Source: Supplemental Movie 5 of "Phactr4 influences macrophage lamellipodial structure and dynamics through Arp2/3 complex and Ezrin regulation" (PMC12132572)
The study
The authors deplete Phactr4, a protein that binds protein phosphatase 1 and monomeric actin, from mouse macrophages with siRNA, and examine cell shape, edge movement, migration and phagocytosis. Ezrin links actin filaments to the plasma membrane and is activated by phosphorylation at T567.

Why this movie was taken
It is source material for kymographs of the cell edge in a drug test. Both panels show Phactr4 siRNA (siPh4) cells, live, by 100x DIC, with no fluorescent marker. Left: vehicle (DMSO). Right: NSC668394 (100 µM in the figure legend), which prevents ezrin T567 phosphorylation. No control-siRNA cell is shown. Cells are on fibronectin-coated glass. The methods give one image every 3 s for 5 min, but the file has 62 frames and no printed clock, so the timing is unsure. The right panel is black in the last frame, with no image there. Scale bar 10 µm.

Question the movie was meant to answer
How does the edge of a Phactr4-depleted cell protrude and retract with and without the ezrin inhibitor, and do the two differ?

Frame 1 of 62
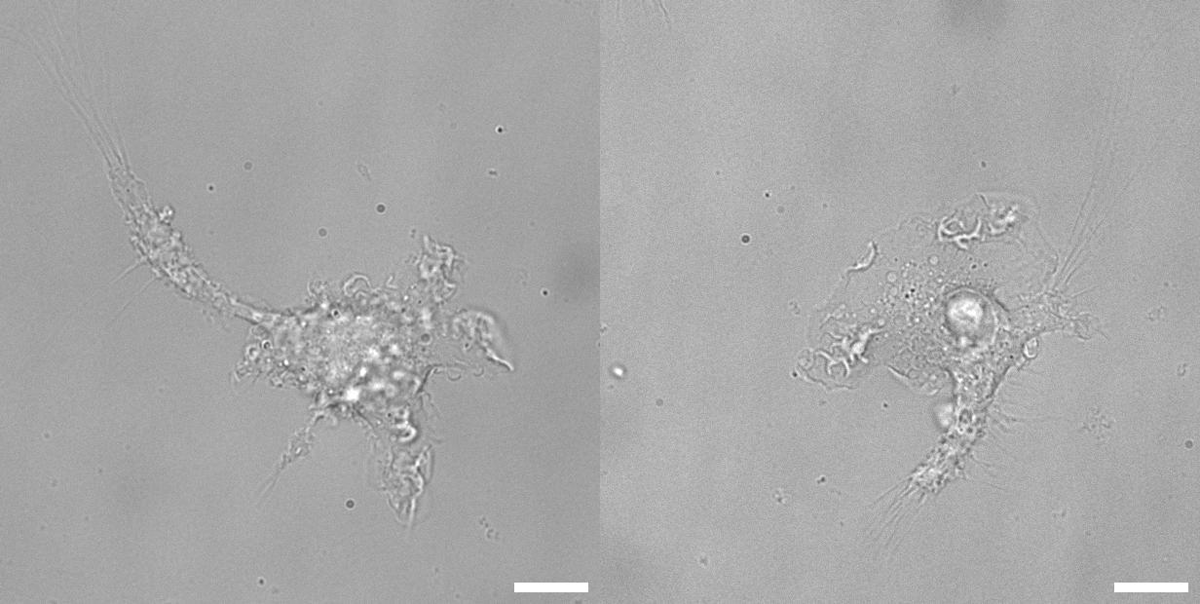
Each panel holds one living macrophage depleted of Phactr4, gripping fibronectin. A macrophage normally advances by polymerising branched actin against its front membrane, making a thin lamella. Where the sheet fails to adhere or lifts, it folds back as a ruffle, while myosin contraction pulls in the rear. Phosphorylated ezrin ties cortical actin to the membrane. In zebrafish progenitor cells, weakening that tie produced more blebs and fewer lamellipodia (PMC2994655), and macrophages lacking ezrin, radixin and moesin still ruffle, migrate and keep normal membrane attachment (PMC11535515). How an ezrin inhibitor should change this edge is therefore open. Phactr4 delivers PP1 to its substrates and its complex with PP1 is linked to cofilin dephosphorylation (PMC7599070), so its loss could plausibly leave cofilin, or ezrin, over-phosphorylated.

The vehicle cell has a thick, granular body and divides its protrusion among several small, ruffled lobes instead of one front. Its long tail ends in fine retraction fibres, membrane threads still anchored where the cell once spread, which suggests incomplete rear release. The inhibitor-treated cell has spread a broad, thin lamella, flat enough to show vesicles within it, with tall ruffles near its margin. It too keeps a tail and retraction fibres, so rear detachment may be impaired in both.

These shapes differ in the direction the drug test hopes for, but they are single cells with no pre-drug view, and one frame cannot show edge speed or persistence.

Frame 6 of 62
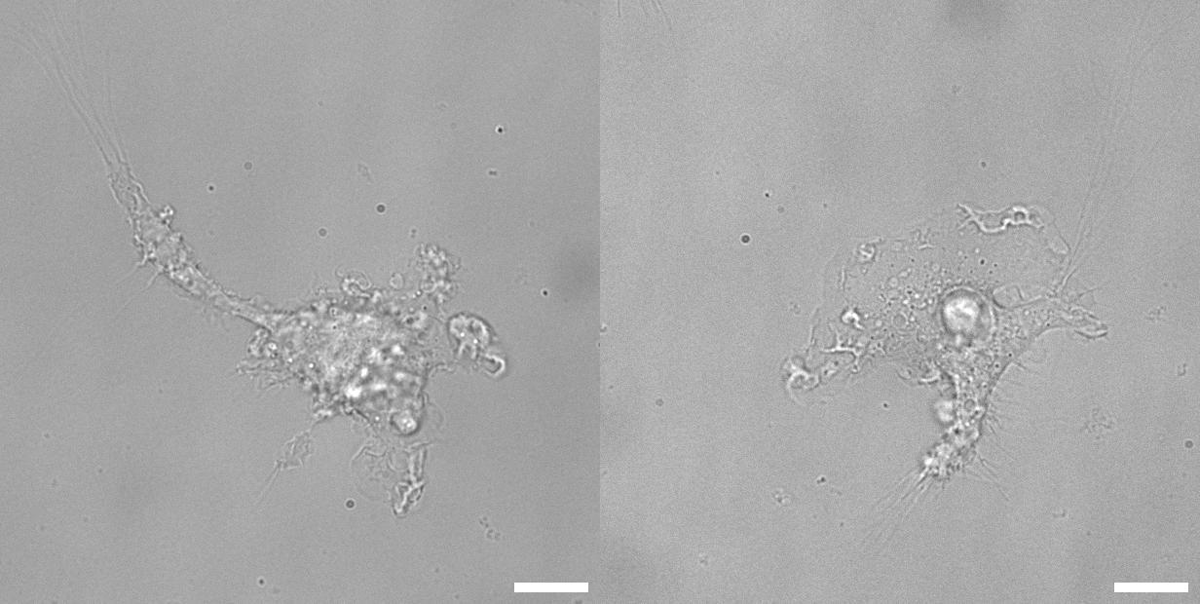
Both cells keep building edge, but they handle it differently. In the vehicle cell, the side lobe facing away from the tail curls back into a thick loop and the neighbouring lobe shrinks toward the body, while body and tail barely move. Its protrusions therefore seem to lift and fold instead of anchoring, probably because adhesions do not stabilise them before actin flow and myosin pull them in.

The treated cell keeps its broad lamella and renews ruffles along it. The folds behind its upper margin fade within two or three frames as a new crest rises at the rim and then drifts slightly inward, as expected if actin polymerises at the edge and flows rearward. One corner of the lamella pushes out a little, then curls up.

The treated cell's tail body also draws in by roughly 2–3 µm, leaving fibres behind, so its rear is not stuck as I suggested. Ruffling clearly persists under the drug, but one cell per condition cannot show that the drug causes the difference.

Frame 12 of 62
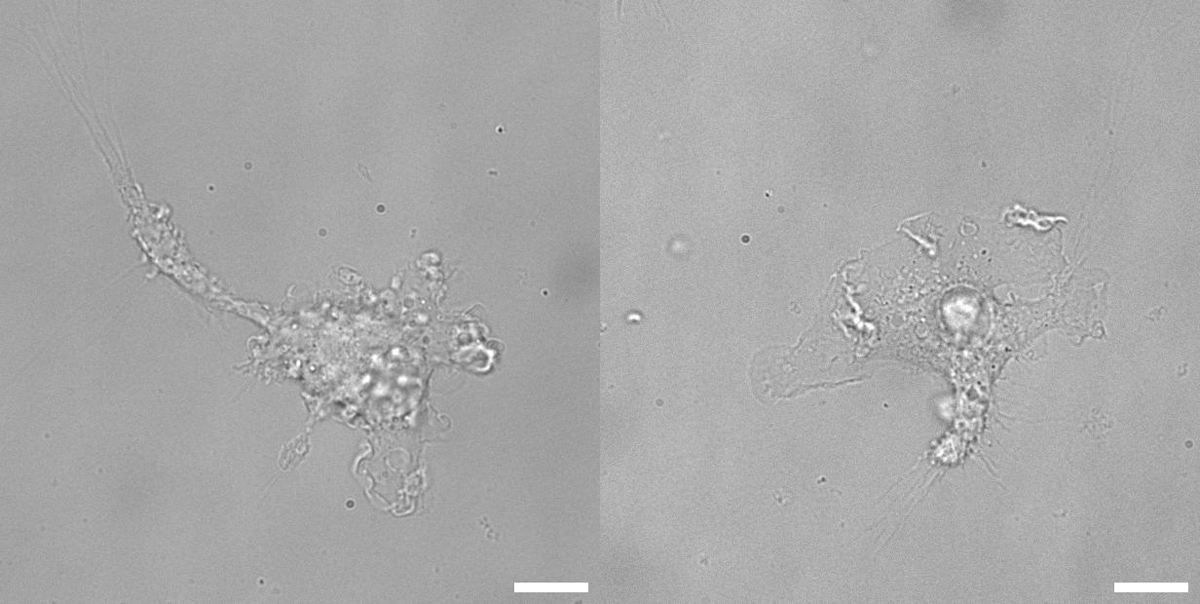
The treated cell reverses the curl at its lamella corner. The folded tip flattens into a thin tongue whose rim ends roughly 4–5 µm farther out, advancing faster in the second half of the interval. Unfolding stored membrane and new actin polymerisation probably both contribute. Beside it, the margin lifts and thickens into a tall ruffle that drifts inward, while the upper crest compacts and a thin sheet opens on the side away from the tongue. Protrusion and folding therefore occur together along one edge, suggesting local control of actin and adhesion. The tail end draws in further, about 4 µm since the first frame.

The vehicle cell also still protrudes: its lower lobe opens into a wider, rim-ruffled sheet, but its tip hardly advances. A clear circle about 3 µm across sharpens at the base of that lobe and keeps its outline, probably a newly formed macropinosome, although no fluid tracer confirms it. The side lobe crumples into a compact fold. The far tail end has not visibly shortened, so the two rears now differ: the treated one is being pulled in and the vehicle one is held.

The tongue fits easier protrusion with less active ezrin, but adhesion or ordinary cell-to-cell variation could also explain it.

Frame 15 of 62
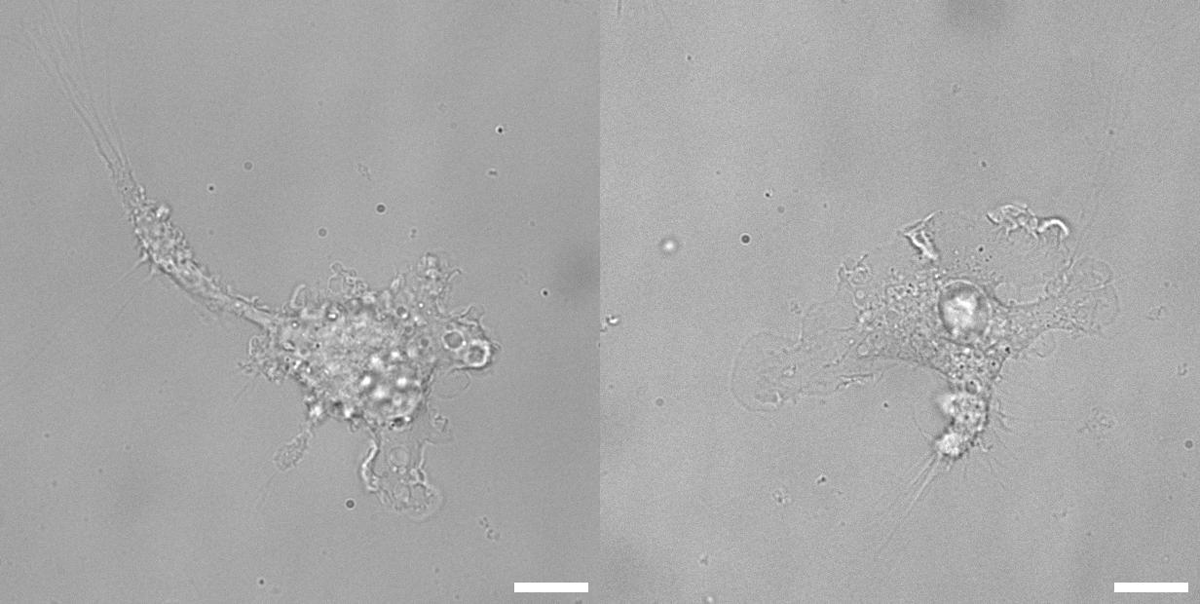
The treated cell now protrudes on two flanks at once. Its tongue broadens into a rounded sheet and advances roughly another 2–3 µm, while the small sheet on the opposite flank smooths and extends by about 1–2 µm. The tall ruffle beside the tongue collapses over these frames, so that region flattens as the edge advances. Some folded membrane may be returning to the sheet, but actin polymerisation probably drives the advance. The upper crest still breaks into fine folds, so the drug has not abolished ruffling. The tail tip draws in slightly.

The vehicle cell's edge is also active. Its lower lobe pushes a thin, smooth sheet just past its folded rim, while one side thickens into a ruffle. Its compact side lobe loosens into two rings; the outer one is a folded cup, but the inner one, 2–3 µm across, already has a clean outline and could be a closed vesicle. The clear circle at the base of the lower lobe persists in place, which favours a macropinosome there.

The vehicle cell can therefore start flat protrusion too. The contrast so far is its smaller extent and heavier folding, consistent with ezrin restraint but not specific to it.

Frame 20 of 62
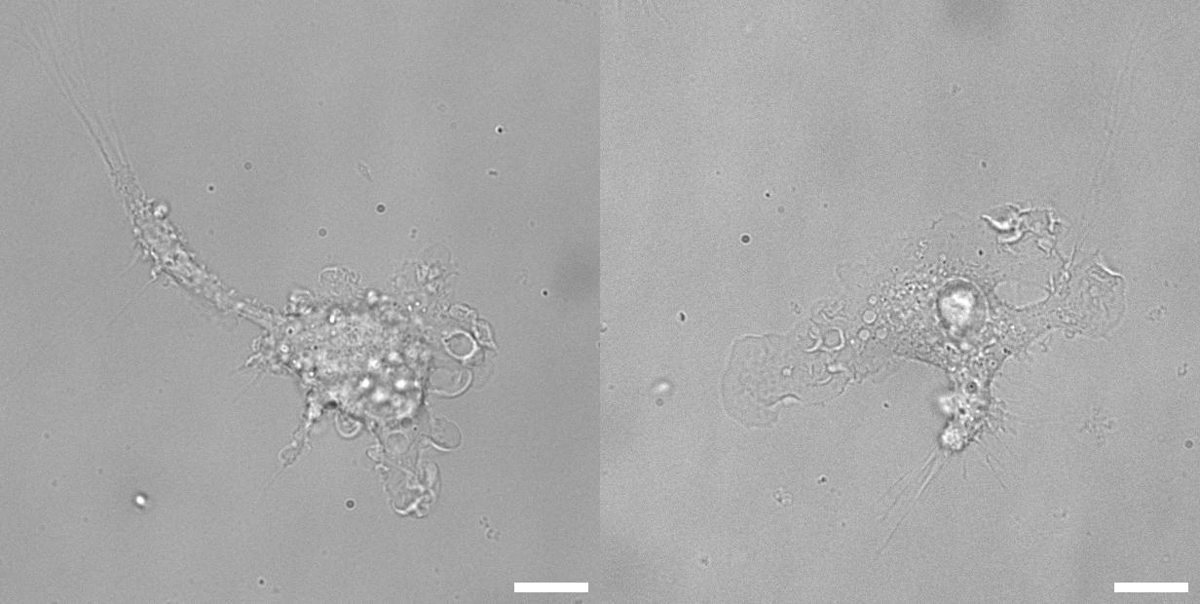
The treated cell's edge slows and returns to ruffling, so protrusion under the drug comes in bouts. Its tongue gains only about 1–2 µm more, mostly in the first frames, and widens. Meanwhile sharp, then ring-like folds rise at the tongue's base, behind the advancing rim, probably as actin pushes up the unanchored upper membrane. The opposite sheet advances about 1 µm before its corner lifts into a fold. The old ruffle over the lamella flattens away, while the upper crest curls into a cup, closes to a ring, then crumples. That resembles a macropinocytic cup, but no sealed vesicle can be followed from it.

The vehicle cell loses the flat advance it had started: the lower lobe's smooth rim thickens and folds with almost no net gain. Small, rounded, smooth-edged protrusions swell out beside it; these could be thin lamellae or blebs. In its side lobe the two rings become one larger ring within about a frame, either by fusing or by opening into a single cup. The circle at the base of the lower lobe moves about 2 µm toward the body, as a macropinosome carried by rearward flow would.

Both cells thus make cup-like ruffles, so the drug spares that machinery. The treated cell still holds its flat gains better, which adhesion could equally explain.

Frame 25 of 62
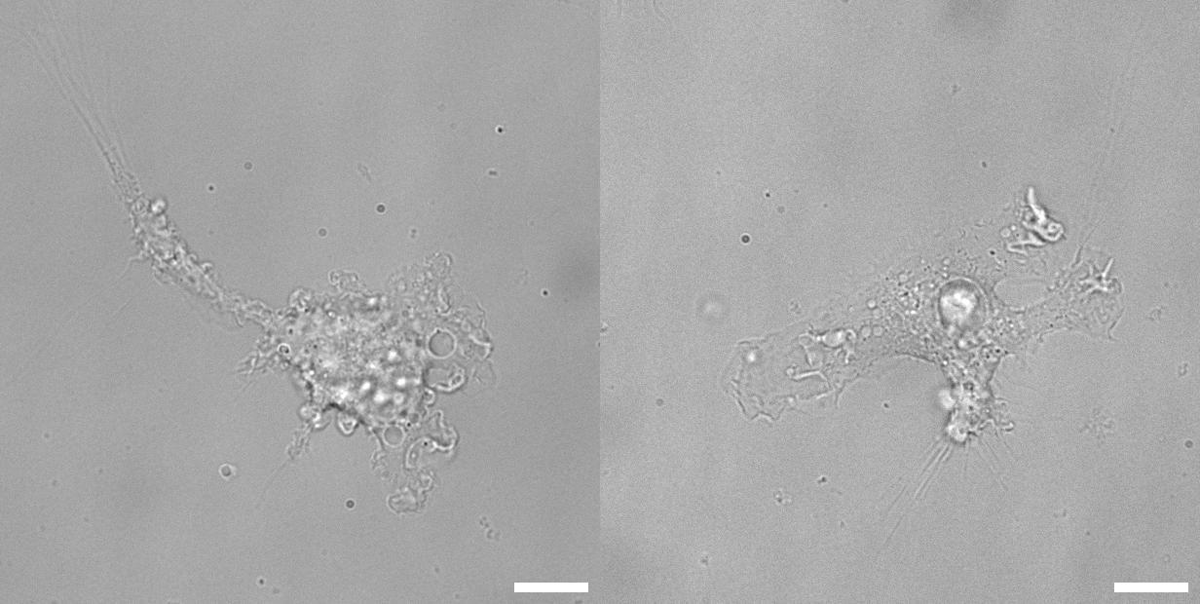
The vehicle cell is probably taking up fluid. The larger ring in its side lobe becomes a clean circle about 4 µm across, keeps that outline, and moves steadily about 2–3 µm toward the body. That fits a sealed macropinosome drawn in by rearward actin flow, though without a fluid tracer an open cup remains possible. The smaller circle at the base of the lower lobe moves almost 1 µm farther bodyward in the first frame, then sharpens and stays. One smooth, rounded protrusion beside that lobe bends into a thick fold, which favours a thin lamella over a bleb. The lower lobe's tip narrows and draws back slightly, so membrane is being folded rather than spread.

The treated cell's advance has stalled. Its tongue holds nearly the same reach, but the rim turns angular, as if pinned at some adhesions and slack or pulled in between them. Its fan also starts to split: the strand of margin joining the upper crest to the opposite sheet disappears within two or three frames, and the crest, no longer linked there, compacts into a tall, star-like ruffle. The opposite sheet folds without net gain. The drug therefore does not give continuous protrusion; the difference that remains is how well flat gains are held.

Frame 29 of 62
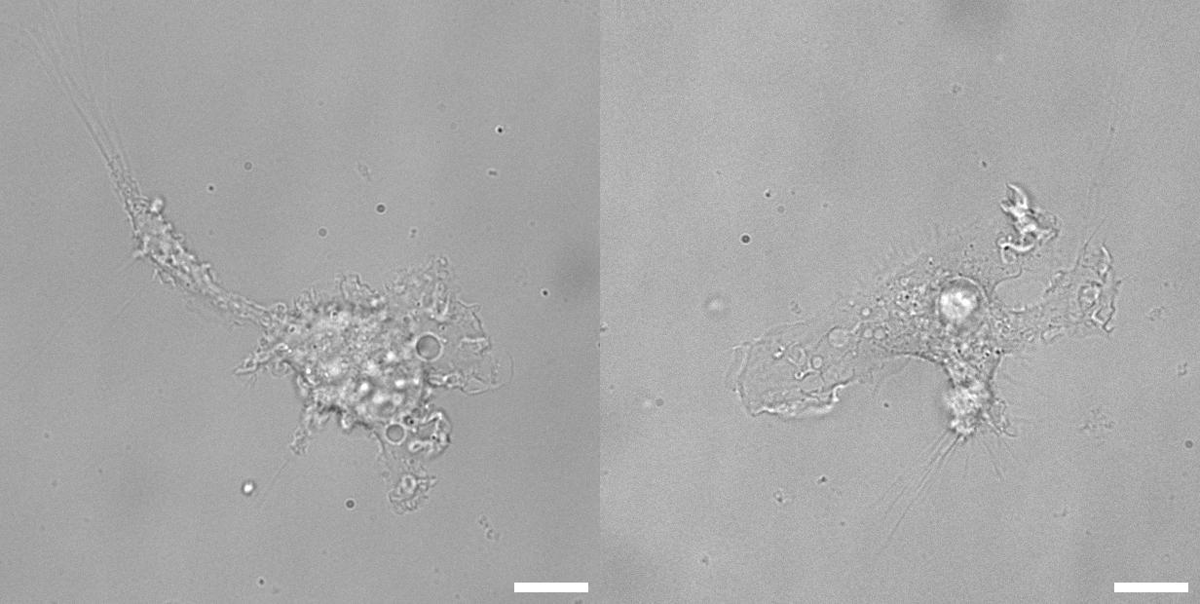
Both cells are probably taking up fluid. In the treated cell, the cup-like fold at the tongue's base rounds up within about two frames into a clean circle 2–3 µm across and keeps its outline, while a smaller circle appears beside the shrinking folds. Sealed macropinosomes fit best, so the drug apparently does not block cup closure here, though no tracer confirms sealing. The vehicle cell's large circle moves almost 2 µm farther toward the body and shrinks slightly, supporting a macropinosome more than an open cup.

The treated tongue also swells a thin, rounded flap from its flank, which by the last frame has folded back into a thick ruffle. It probably failed to anchor before actin flow and contraction pulled it in. The tongue's far rim draws back about 1 µm. Meanwhile the vehicle cell slides a thin sheet roughly 2–3 µm past its side lobe. My earlier contrast in holding flat gains is therefore weaker: the treated cell also loses new sheet, and the vehicle cell can still gain it.

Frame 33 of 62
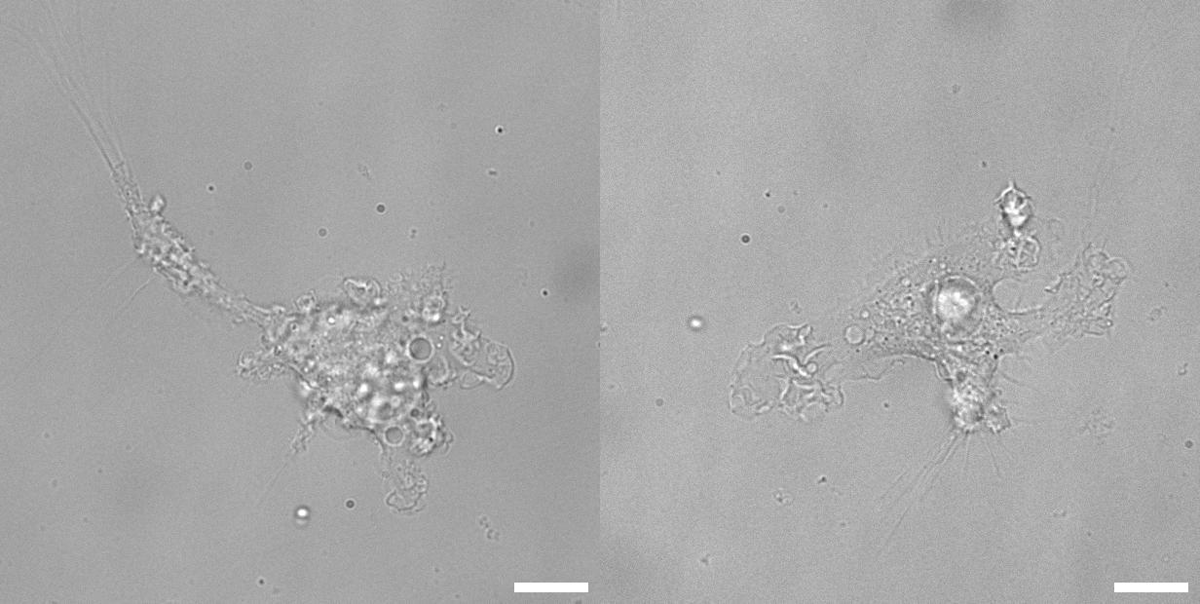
The treated cell now crumples its tongue without giving up ground. The far rim holds nearly the same reach and loses its angular outline, while the flanks bulge into rounded, scalloped lobes. The thick flank ruffle breaks up, and sharp folds rise across the middle of the tongue, mostly in the last two frames. A sheet still attached at its rim probably buckles as rearward actin flow or contraction compresses the slack membrane behind it. The 2–3 µm circle slides about 2 µm toward the body without changing shape, which strengthens the case for a sealed macropinosome. The opposite sheet flattens its folded margin and advances roughly 1–2 µm.

The vehicle cell keeps the new sheet beyond its side lobe: the rim thickens into an arc but does not fall back, while ruffles behind it drift inward. Its large circle moves about 1 µm bodyward and shrinks slightly, and a new cup-like fold opens on the upper body margin. Holding a flat gain is therefore not unique to the drugged cell, so my earlier contrast weakens further.

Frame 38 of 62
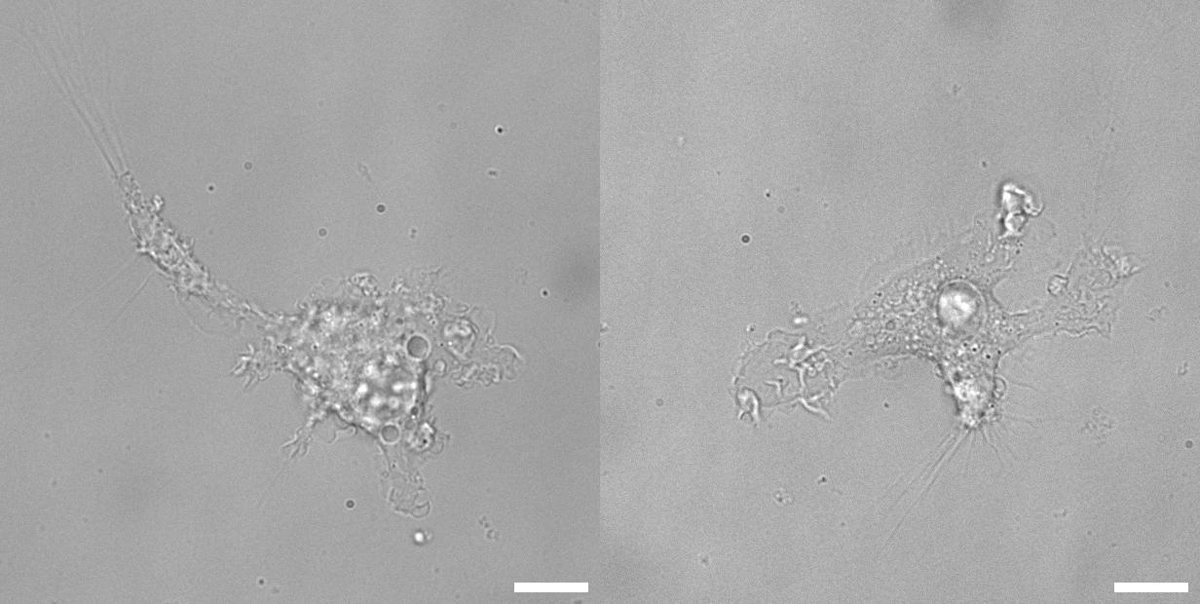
Both cells now fold their sheets with little loss of reach, so the drug-treated edge looks even less distinct. In the treated cell, one far corner of the tongue rears up within about two frames and stays as a tall loop, while the rest of the rim holds. The sharp folds behind it spread, then fade, probably because actin flow is remodelling slack membrane over a sheet still anchored at its rim. On the opposite sheet, the tip gains about 2 µm as an inner fold rounds into a small ring. The upper crest absorbs or loses the folds at its base, then uncurls into a tall loop.

In the vehicle cell, the held side sheet crumples into thin folds late in the interval, as a cup about 4 µm long opens behind it, yet its tip still pushes a new rim about 1 µm farther out in the last frame. The upper cup collapses without a visible vesicle, so not every cup seals.

The likely macropinosomes in both cells nearly stop moving. The treated one keeps its size of a little over 2 µm until its outline blurs among the vesicles near the nucleus, so focus or crowding, not fluid loss, is the simpler reading.

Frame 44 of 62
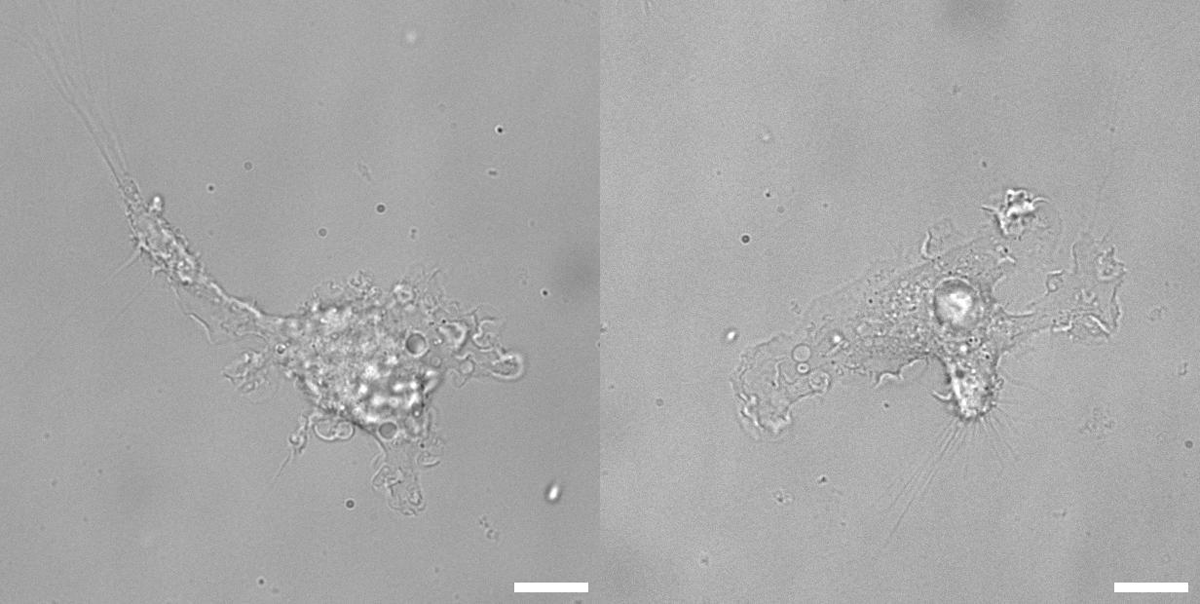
The treated cell probably turns some of its folds into fluid-filled vesicles. The sharp folds across its tongue clear within about three frames, leaving two clean circles, roughly 2.5 and 1.5 µm across, at the tongue's base. They keep their outlines afterward, which fits sealed macropinosomes, and a flank ruffle then curls into another ring that may still be open. The tongue's raised corner meanwhile flattens and gains about 2 µm.

New thin sheets also emerge along both margins of the lamella and beneath the upper crest, which has broken from a loop into a star-like ruffle. The opposite sheet's tip falls back about 2–3 µm while the sheet widens, so gain and loss coexist in one cell. Protrusion is probably being redistributed locally.

The vehicle cell shows the same coexistence on a smaller scale: its side lobe slides a thin, smooth rim about 1 µm farther out, then draws it back into a thick ruffle near the starting reach. The cup behind collapses into folds with no vesicle visible from it. Smooth, rounded lobes swell at its lower flank, either lamellae or blebs. The treated cell opens more thin margin here, compatible with looser membrane tethering but not proof of it.

